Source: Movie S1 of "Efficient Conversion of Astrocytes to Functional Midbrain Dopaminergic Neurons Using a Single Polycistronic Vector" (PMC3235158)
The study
The authors put three transcription factors (ASCL1, LMX1B and NURR1, on a single doxycycline-inducible lentiviral vector) into cultured astrocytes from postnatal mouse cerebral cortex, aiming to turn them directly into dopaminergic neurons, and then test the identity and function of the resulting cells.

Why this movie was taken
It is part of the functional tests on the treated cells. Before factor induction, the astrocytes also received a lentivirus carrying the calcium sensor GCaMP3 under the neuron-specific MAP2 promoter; its fluorescence gets brighter when calcium inside the cell rises. The movie is a single greyscale panel of living cells in a glass-bottom dish, filmed on an Olympus iX-81 microscope with a 60× oil objective, with one bright GCaMP3-expressing cell near the centre. No stimulus is mentioned. The frame interval, the day after induction and the scale are not given, and no clock or scale bar is seen in the first and last frames. The file has 539 frames, of which only about 114 are distinct.

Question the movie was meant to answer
How does the intracellular calcium signal in a cell made this way behave over time?

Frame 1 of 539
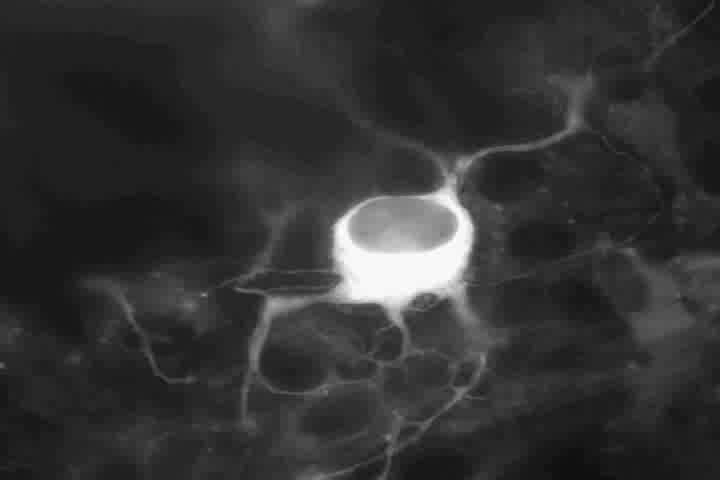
The cell at the centre has a neuron-like form: a compact, rounded body gives off several tapering processes that branch and curve around dark, rounded areas, probably unlabelled neighbours. It comes from a culture of cortical astrocytes given ASCL1, LMX1B and NURR1, and its strong GCaMP3 signal shows that the MAP2 promoter is active, which supports a neuronal programme but does not establish dopaminergic identity or excitability.

GCaMP3 joins a circularly permuted GFP to calmodulin and the M13 peptide; calcium binding to calmodulin makes it brighter. In neurons, firing opens voltage-gated calcium channels, calcium rises quickly, and pumps and exchangers then clear it. The recording asks whether this cell produces such rises without any stated stimulus. Astrocytes also generate calcium signals, typically slower and largely from internal stores, so timing and spread will matter.

At this moment the sensor fills the cytoplasm and processes but is much weaker in the large, off-centre nucleus. That exclusion is normal for GCaMP3 and suggests a cell that is not grossly damaged. Brightness reflects both sensor amount and calcium, so one frame cannot say whether the cell is resting or active. The cell body is near saturation, so further rises may show better in the nuclear region and the processes.

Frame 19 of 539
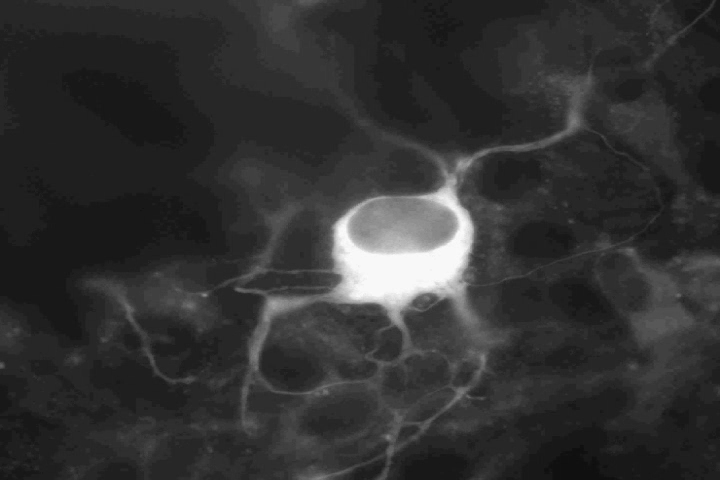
The cell shows no calcium rise over this short stretch; if anything its calcium is drifting down. GCaMP3 in the nuclear region and the rim around it dims by about 3–4%, while the processes lose only 1–2%, and no brightening travels along any branch. A slow fall that is clearer in the soma than in thin branches would fit the tail of an earlier rise, with pumps and exchangers still removing calcium from the larger volume. Because the cytoplasm beside the nucleus is near saturation, its true change is hidden, and so few distinct images say little about how often the cell is active.

The processes also hold their shape and position. One very fine, even-calibre fibre is now easier to follow, looping from the end of the upper branch back toward the cell body; it looks clearer because compression has eased, not because it grew. It could be an axon, but no axonal marker is shown, and whether it belongs to this cell is uncertain.

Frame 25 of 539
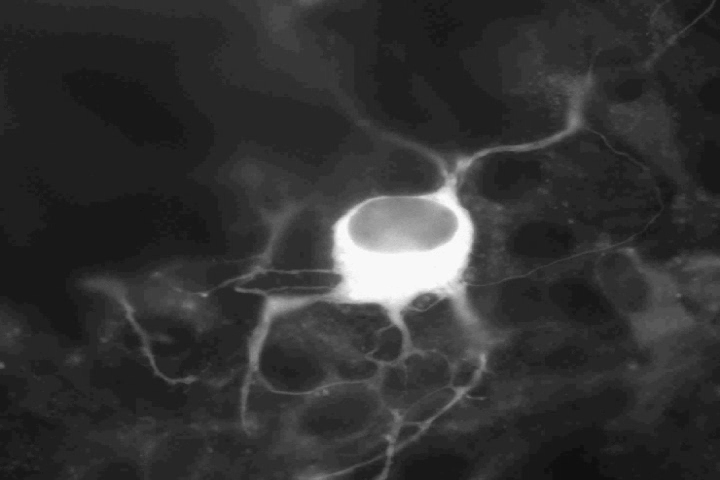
The cell has begun a calcium rise. In a single new image GCaMP3 brightens throughout it: by about 7% in the nuclear region, about 10% in the lower processes and the bases where they leave the soma, and about 6–7% in the far tapering process and the sharp upper branch. The cytoplasm around the nucleus becomes more uniformly saturated. No wave travels along a branch, and the unlabelled neighbours stay level, which argues against a lamp change.

A rise shared by soma and arbor within one image step fits action potentials spreading through the cell and opening voltage-gated calcium channels. Widespread synaptic input, or release from the endoplasmic reticulum that is fast compared with the image interval, would look the same. The nuclear region joins in at once; in cultured hippocampal neurons nuclear and cytoplasmic transients are also nearly synchronous at slow frame rates (PMC1950097), although here blurred light from cytoplasm above and below the nucleus could contribute. It counts as a transient only if it later decays. The cell's shape is unchanged, so movement or swelling is an unlikely cause.

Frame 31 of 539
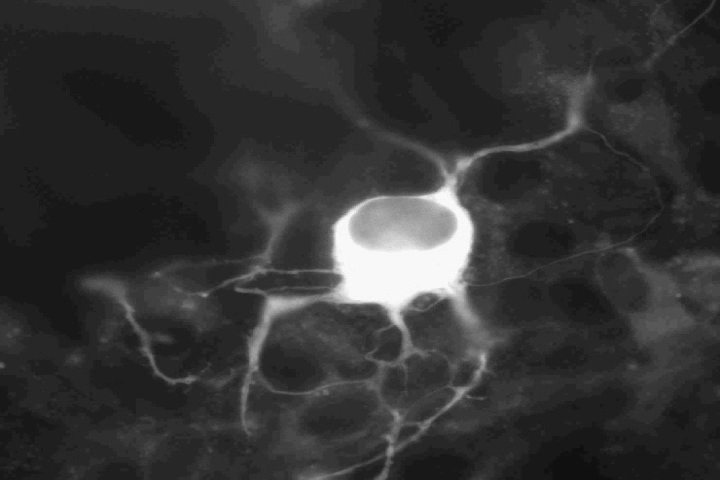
The cell's calcium is climbing steeply. GCaMP3 gains a further 12–13% in the lower processes and their bases, 8–10% in the far process and the sharp upper branch, and about 7% in the nuclear region, all in the same image step. The saturated area of the soma widens toward the process bases, and the neighbours do not change.

Soma, arbor and nuclear region therefore rise together over at least two successive images, with no visible site of origin. This strengthens the reading of a whole-cell transient rather than a small somatic drift. The build-up over more than one image suggests continued calcium entry, as in a burst of action potentials or sustained synaptic drive, though store release and GCaMP3's own slow response remain possible. Without a known frame interval, the speed cannot be judged. The processes keep their shape, so the change is not remodelling.

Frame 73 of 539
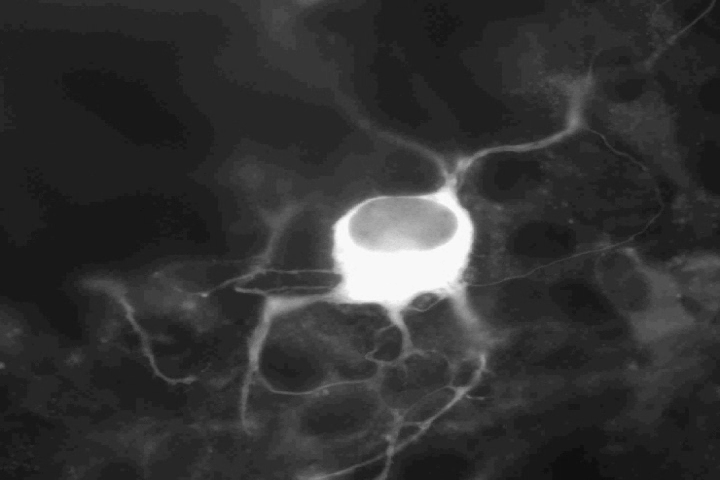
The cell completes a large calcium transient. GCaMP3 keeps climbing to a peak around frames 43–49, when the lower processes stand about 35–70% above their starting level once local background is removed, the sharp upper branch about 40% and the nuclear region about 25%. The signal then falls: the processes lose half of their gain within roughly 15–25 frames of the peak and about three-quarters of it by the end.

The nuclear region peaks about one image later and has given back only a third of its gain by frame 73. Thin processes, with much membrane for little volume, clear calcium faster through pumps and exchangers than the soma does, and the nucleus, which has no plasma membrane of its own, must empty through the cytoplasm. Light blurred from the cytoplasm around it may also give the nuclear region the soma's time course.

A climb over four or five images followed by a slower fall fits a burst of calcium entry, probably from firing, then clearance, with GCaMP3's slow calcium release stretching the tail. Store release could give a similar shape. The neighbours stay nearly level, so neither a lamp change nor bleaching explains the fall, and the branches keep their layout.

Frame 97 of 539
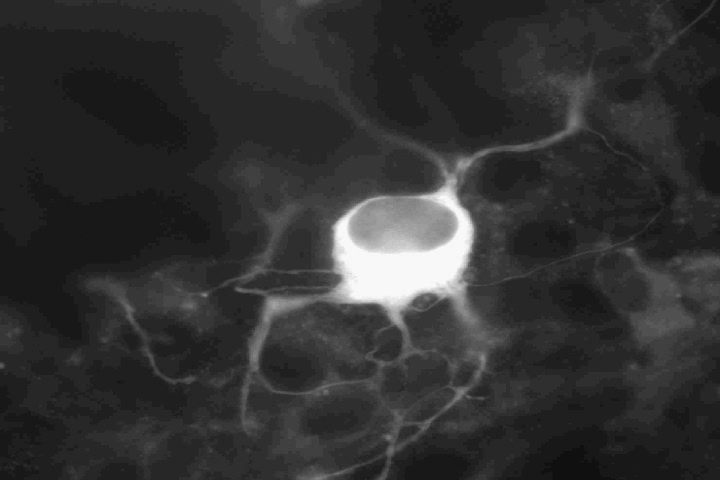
The cell is in the slow tail of its first calcium transient. GCaMP3 in the lower processes, the far process and the upper branch settles back to about its level before the rise, while the nuclear region and the rim of the soma keep falling in small steps and are still above it. The saturated cytoplasm draws back from the lower edge of the nucleus as this happens. No new rise interrupts the decline.

The difference between compartments fits clearance: the thin branches have already emptied, and the pumps, exchangers and endoplasmic reticulum of the soma are still removing calcium from a larger volume. The nuclear region loses about 6–7% here, whereas the unlabelled neighbours lose only about 1%. Gradual bleaching or a slow lamp decline, which should affect both, can therefore explain only a small part of the dimming. The processes keep their layout, so retraction does not explain it.

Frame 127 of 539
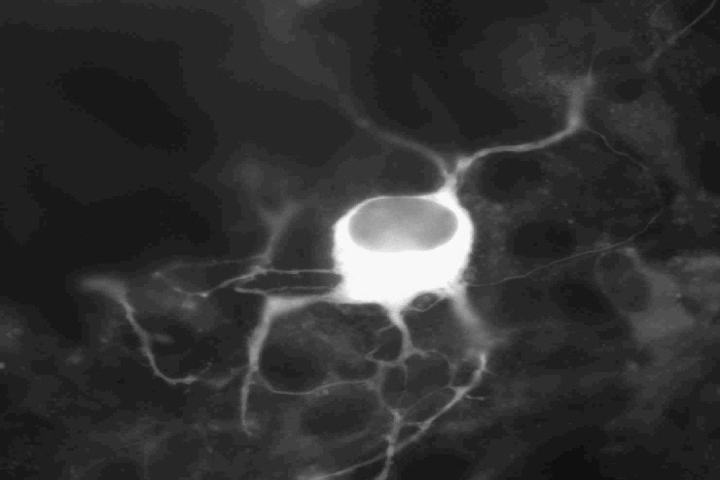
The cell has begun a second calcium rise. After a nearly flat stretch, GCaMP3 brightens in the last two new images, at frames 121 and 127, in every compartment: by about 17% in the lower processes, 12–14% in the far process and the sharp upper branch, and 9% in the nuclear region. The blurred upper branch gains less, probably because it is out of focus. The saturated cytoplasm spreads again at the edge of the nucleus.

The rise repeats the first one about 96 frames earlier: all branches together, no visible wave and no change in the neighbours. This fits action potentials spreading through the arbor and opening voltage-gated calcium channels; widespread synaptic input or fast store release remains possible, and the unknown frame interval keeps speed from deciding.

Bleached sensor does not recover, so the rebound confirms that calcium drives these changes. The branches were already present and have brightened, not grown.

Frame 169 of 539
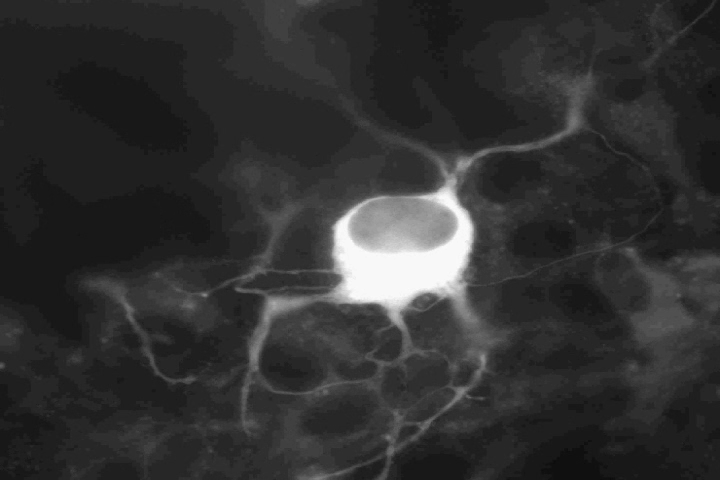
The cell's second calcium rise peaks and then decays. GCaMP3 goes on brightening for about two more images, to a maximum around frames 139–144, and then fades in the lower processes, the side branches, the far process and the upper branch together. Most processes lose half of the gain within about 15–25 frames of the peak. No further rise interrupts the fall.

The nuclear region takes part clearly, gaining about 13% over the whole rise, but it falls more slowly and is still well above its starting level at the end. As in the first event, the soma and nuclear region hold their raised signal longer than the thin branches, which fits slower clearance from a larger volume.

The same sequence of climb, short peak and slower shared decline strengthens the reading of repeated calcium entry, probably during a short burst of firing, cleared by membrane pumps, sodium–calcium exchange and the endoplasmic reticulum. Store release could give a similar shape. The peak is somewhat lower than the first, so the calcium load may have been smaller, though bleaching and saturation make the comparison uncertain.

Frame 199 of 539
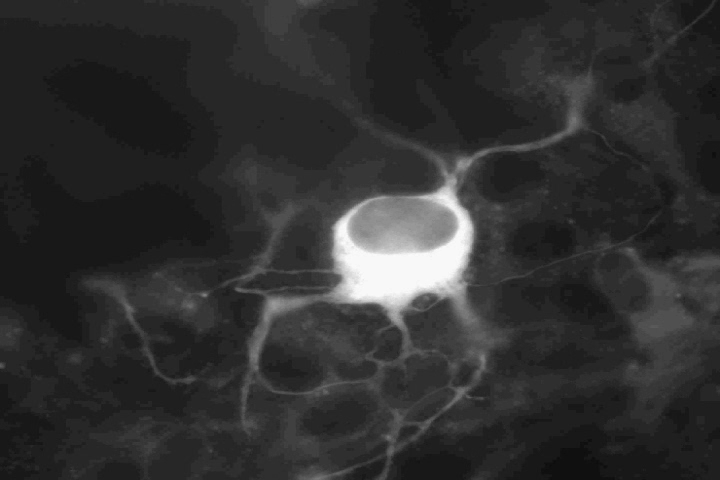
The cell is still settling after its second calcium rise, and no new rise appears. GCaMP3 falls slowly in the lower processes, the far process and the upper branch, and faster in the soma's rim and nuclear region, which lose about 7%. There is no sudden step up in any part.

This slow tail fits calcium returning to rest as pumps, exchangers and the endoplasmic reticulum remove the last excess, with the soma again lagging behind the thin branches. The processes have by now slipped slightly below their level before this rise. The unlabelled neighbours lose under 1% over the same stretch, so bleaching or a lamp decline probably adds to the fall but does not account for most of it.

The cell is therefore not driving calcium up in rapid succession, although single action potentials could escape GCaMP3, especially in the saturated soma. The arbor keeps its layout, so the dimming is not retraction.

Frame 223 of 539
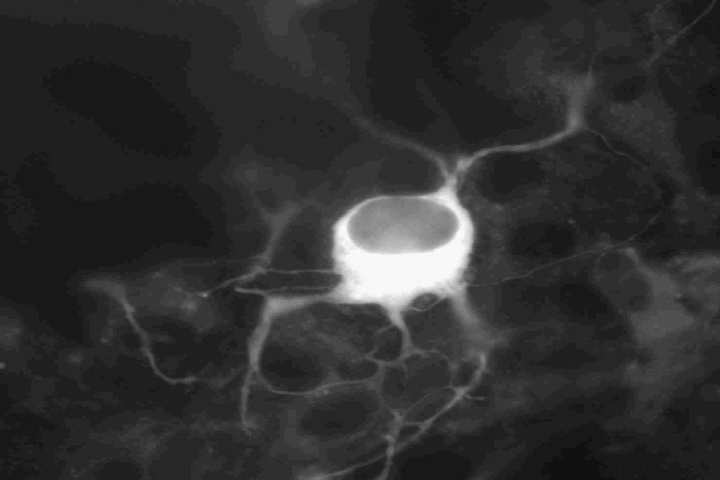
The cell reaches the end of its recovery and may be starting another calcium rise. GCaMP3 in the processes is almost level through most of the interval, while the nuclear region and the soma's rim fall a few per cent more and the margin of the soma drops below saturation. The cell is then probably near its resting calcium, with pumps and exchangers balancing leak.

In the very last image the trend turns. The signal gains about 2–3% at the bases of the lower processes, in the soma's rim and in the lower branches, and slightly in the far process and nuclear region, while the neighbours stay level. That is small, but it is shared across the cell and opposite to the preceding drift, so it could be the first step of a third rise; it needs a further increase to be sure.

Both the cell's resting level and the neighbours' signal are a few per cent lower than at the start of the movie, which fits slow bleaching or a lamp decline under the calcium changes. The unchanged arbor again argues against retraction.

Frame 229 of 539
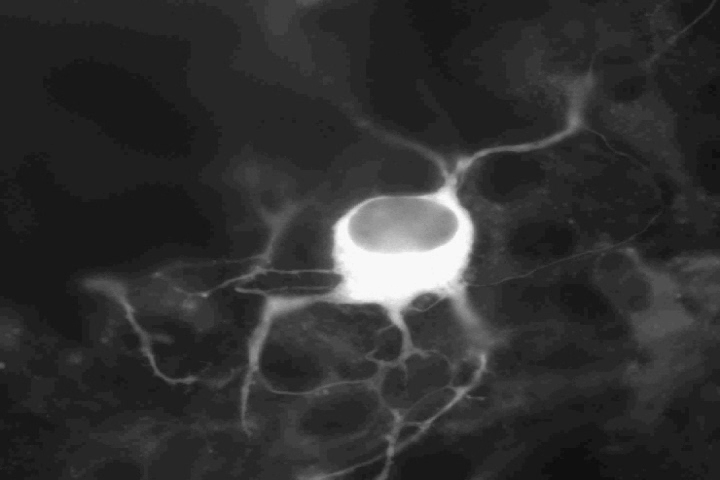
The cell's third calcium rise is now clear. GCaMP3 gains about 10–12% in the lower processes, the far process and the sharp upper branch in one new image, and about 6% in the nuclear region; the cytoplasm below the nucleus, which had begun to fall below saturation, is uniformly saturated again. The small upward step seen in the previous image was its beginning.

The soma, arbor and nuclear region again rise together with no visible wave. This fits another episode of firing that opens voltage-gated calcium channels across the cell; synaptic input or fast store release could also cause it. The dim neighbours stay level, which argues against a lamp change. The onset follows the second by about 100–105 movie frames, close to the 96 between the first two. A gradual shared fall should follow.

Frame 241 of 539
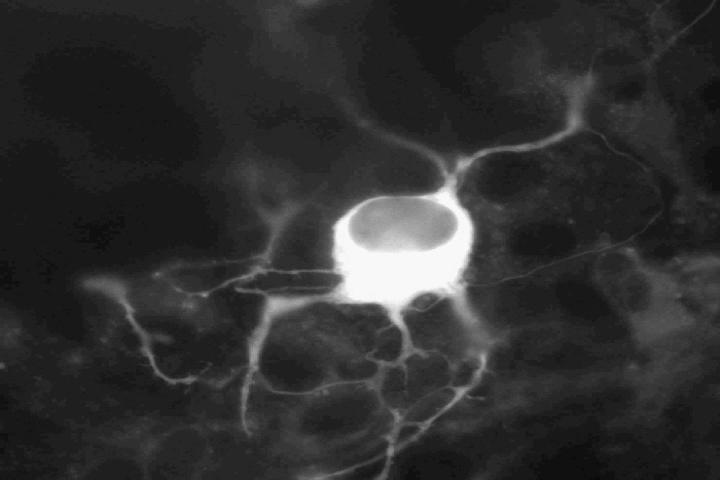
The cell's calcium goes on rising toward its third peak. GCaMP3 gains a further 7–8% in the lower processes and the far process, and about 4% in the nuclear region, over two more images, and the cytoplasm below the nucleus stays saturated out to the bases of the lower processes. Each step is smaller than the one before, so the rise is levelling off. No wave travels along a branch.

A climb spread over several images, as in the earlier events, suggests calcium entry that continues for a while, such as a burst of firing or sustained drive, rather than one instantaneous load; GCaMP3's own slow response may contribute.

In the last image the unlabelled surround darkens abruptly by about 3–5% everywhere while the cell still brightens. So uniform a step across all dim areas is more likely a change in lamp or image encoding than biology, and it makes dim neighbours unsuitable for comparison across this moment. The arbor's layout is unchanged.

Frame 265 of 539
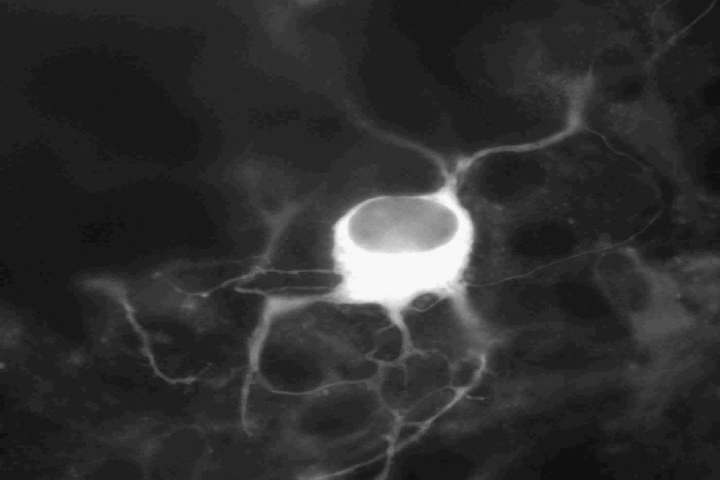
The cell's third calcium transient peaks and starts to decay. GCaMP3 holds its maximum until about frame 249, then falls in the lower processes, the far process and the upper branch, which give up roughly half of their gain or more by the end. The nuclear region peaks at about the same time or one image later and loses only about a third of its gain, so the soma again clears more slowly than the thin branches.

A rise over several images, a short peak and a slower shared decline fit a burst of calcium entry, probably from firing, followed by clearance through pumps, exchangers and the endoplasmic reticulum. GCaMP3's slow calcium release may stretch the tail.

Three rises have now begun about 96 and then 100–105 movie frames apart. This could be a slow intrinsic rhythm or rhythmic network input. The periodic image refreshes of the file come at other moments, so they do not create the pattern. The timing of the next rise will test the rhythm.

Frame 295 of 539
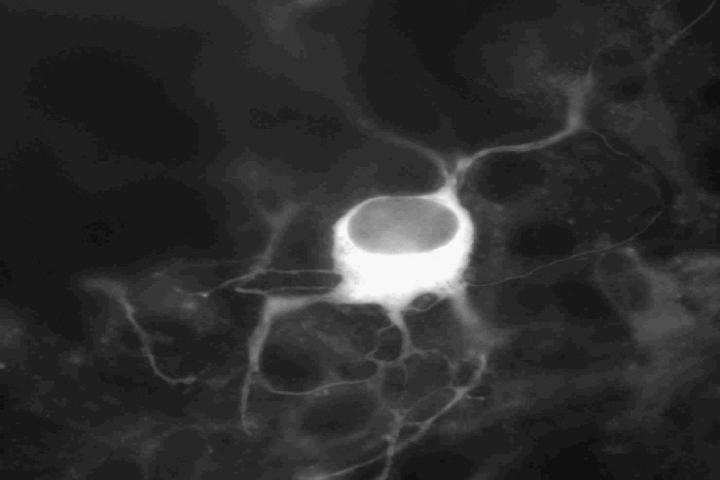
The cell is in the slow tail of its third calcium event, and no fourth rise has begun. GCaMP3 declines in small, gradual steps: the margin of the soma and the bases of the lower processes drop below saturation, the nuclear region loses about 5%, and the lower processes, the far process and the upper branch lose about 5–7% as they settle near the level from which they rose.

This repeats the tails of the first two events. It fits pumps, exchangers and the endoplasmic reticulum removing the last excess calcium, with no large new entry to oppose them. The nuclear region is still above its level before the third rise while most processes are already close to theirs, the same lag between soma and thin branches as before.

The spacing so far would put another rise near frame 325, so this quiet stretch neither supports nor weakens a rhythm. The arbor keeps its layout, so retraction does not explain the dimming.

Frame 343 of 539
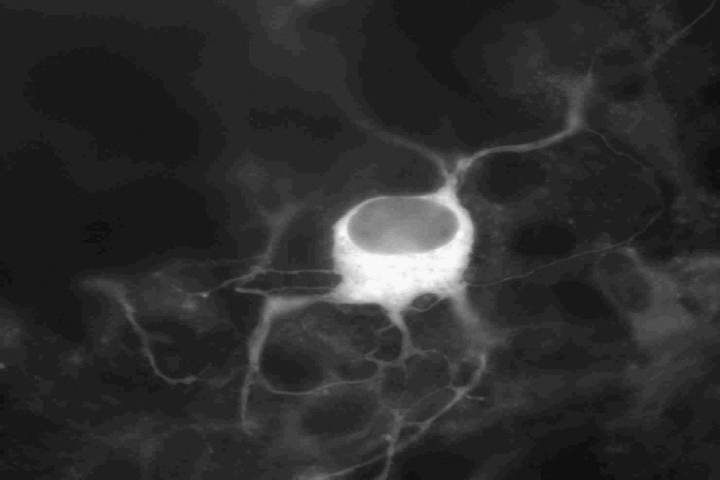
The cell comes to rest after its third calcium transient, without a new rise. GCaMP3 in the lower processes, the far process and the upper branch flattens to a steady level, losing only 2–3% over the whole stretch. The nuclear region and the soma's rim still fall, by about 7–8%, and the cytoplasm below the nucleus drops out of saturation and turns mottled.

The flat processes suggest that resting calcium has been reached there, with pumps and exchangers balancing leak, while the larger soma finishes more slowly. The longer quiet interval lets the soma settle lower than before the second and third rises; gradual bleaching or a slow lamp decline probably adds a little. The mottling probably reflects organelles that exclude the cytosolic sensor, previously hidden by saturation, though compression may add some grain.

A rise expected near frame 325 from the earlier spacing has not come by frame 343, so the cell does not keep strict time, although a late rise remains possible. The arbor keeps its layout and the nucleus still excludes most sensor, so there is no sign of damage.

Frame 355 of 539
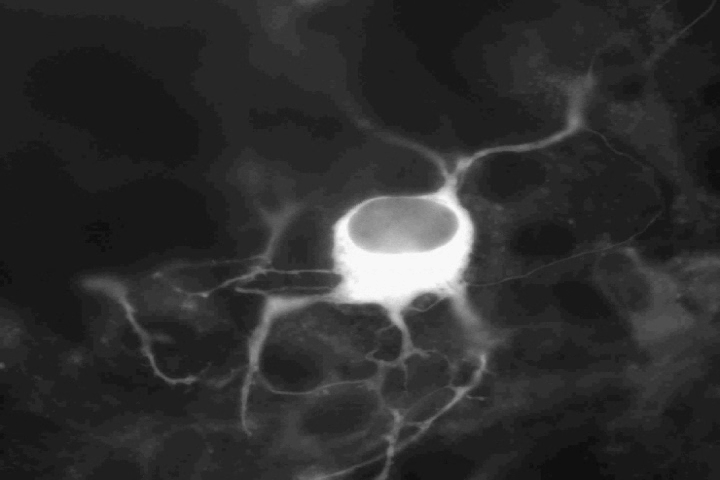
The cell has begun its fourth calcium rise. In two successive images GCaMP3 brightens everywhere together: the mottled cytoplasm below the nucleus returns to near-uniform saturation, the lower processes gain about 15%, the far process and the sharp upper branch about 14% and the nuclear region about 9%. The soma does not lead; each compartment makes a similar share of its gain in the first of the two steps. The dim neighbours stay level, which argues against a lamp change.

A rise shared by soma, arbor and nuclear region again fits firing that opens voltage-gated calcium channels, though synaptic input or store release remains possible. The build-up over two steps could mean continuing calcium entry, repeated firing, or GCaMP3's own slow response.

This onset comes roughly 120–125 movie frames after the third, against 96 and about 100–105 before. The cell therefore repeats the event at similar but not equal intervals, as a loose, slow recurrence. A shared decay should follow.

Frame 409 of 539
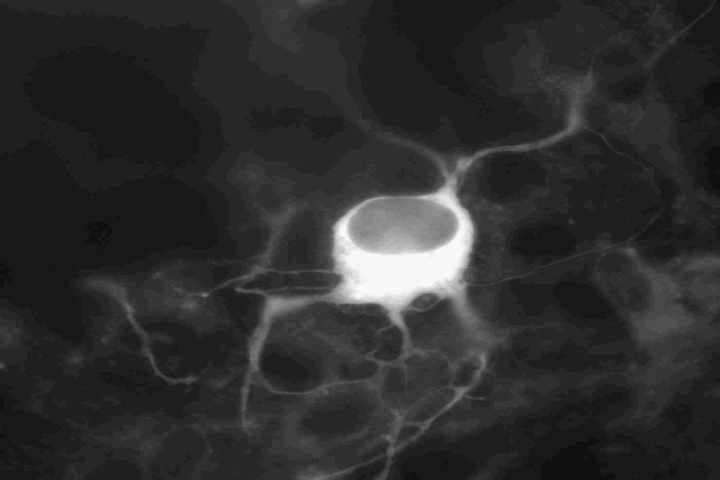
The cell's fourth calcium rise peaks and decays. GCaMP3 climbs a little further to a maximum around frames 361–375, then fades in the lower processes, the side branches, the far process and the upper branch, which lose half of their gain in about 20–30 frames. The nuclear region peaks late and needs about 36 frames to lose half, and the cytoplasm below the nucleus becomes mottled again only toward the end. The soma thus clears more slowly than the thin branches, although saturation also hides its early fall.

Four events now share a climb over several images and a slower decline, so repeated spontaneous calcium entry, probably from firing, followed by pump and exchanger clearance is the best reading. Store release would still fit, because no action potentials were recorded and the frame interval is unknown.

In the second half of the interval, an unlabelled neighbour enclosed by the lower processes slowly brightens by about 15% and stays bright, out of step with the central cell. It may be a slow calcium rise in a weakly expressing cell, perhaps an astrocyte, but a cell thickening or shifting into focus would look similar.

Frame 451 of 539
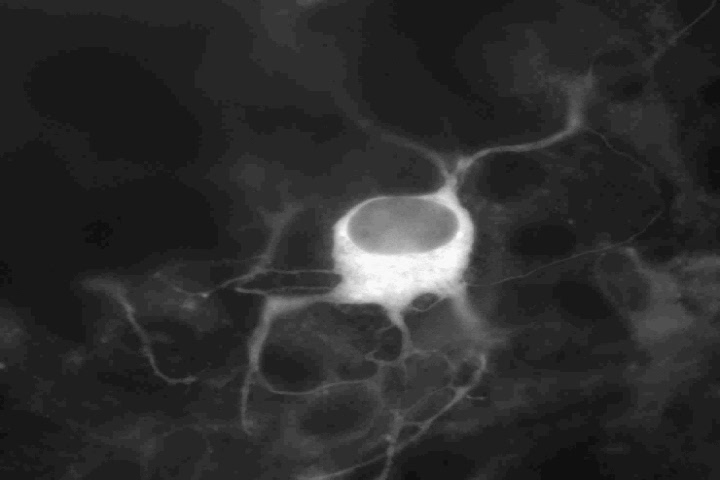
The central cell is in the slow tail of its fourth calcium event, while a neighbour next to it brightens. In the central cell GCaMP3 fades in small steps without a rebound: the processes lose about 4%, the nuclear region about 6%, and mottling spreads through the cytoplasm below the nucleus. The same mottled pattern returns as before this rise, which fits stable organelles that exclude the cytosolic sensor.

Between two of the lower processes, just under the soma, an unlabelled neighbour gains about 20% from roughly frame 411 to 447 and then holds. It lies beside the territory that brightened in the previous interval, and toward the end a patch beyond the outer lower process begins to follow. A slow spread from cell to cell would fit an astrocyte calcium wave carried through gap junctions or by released ATP, as known from other cultures after mechanical stimulation (PMC5640625). The dim signal may come from weak sensor expression or autofluorescence, so movement or a focus change in these thin cells cannot be excluded.

Earlier spacings would place the central cell's next rise roughly between here and frame 475. The arbor keeps its layout.

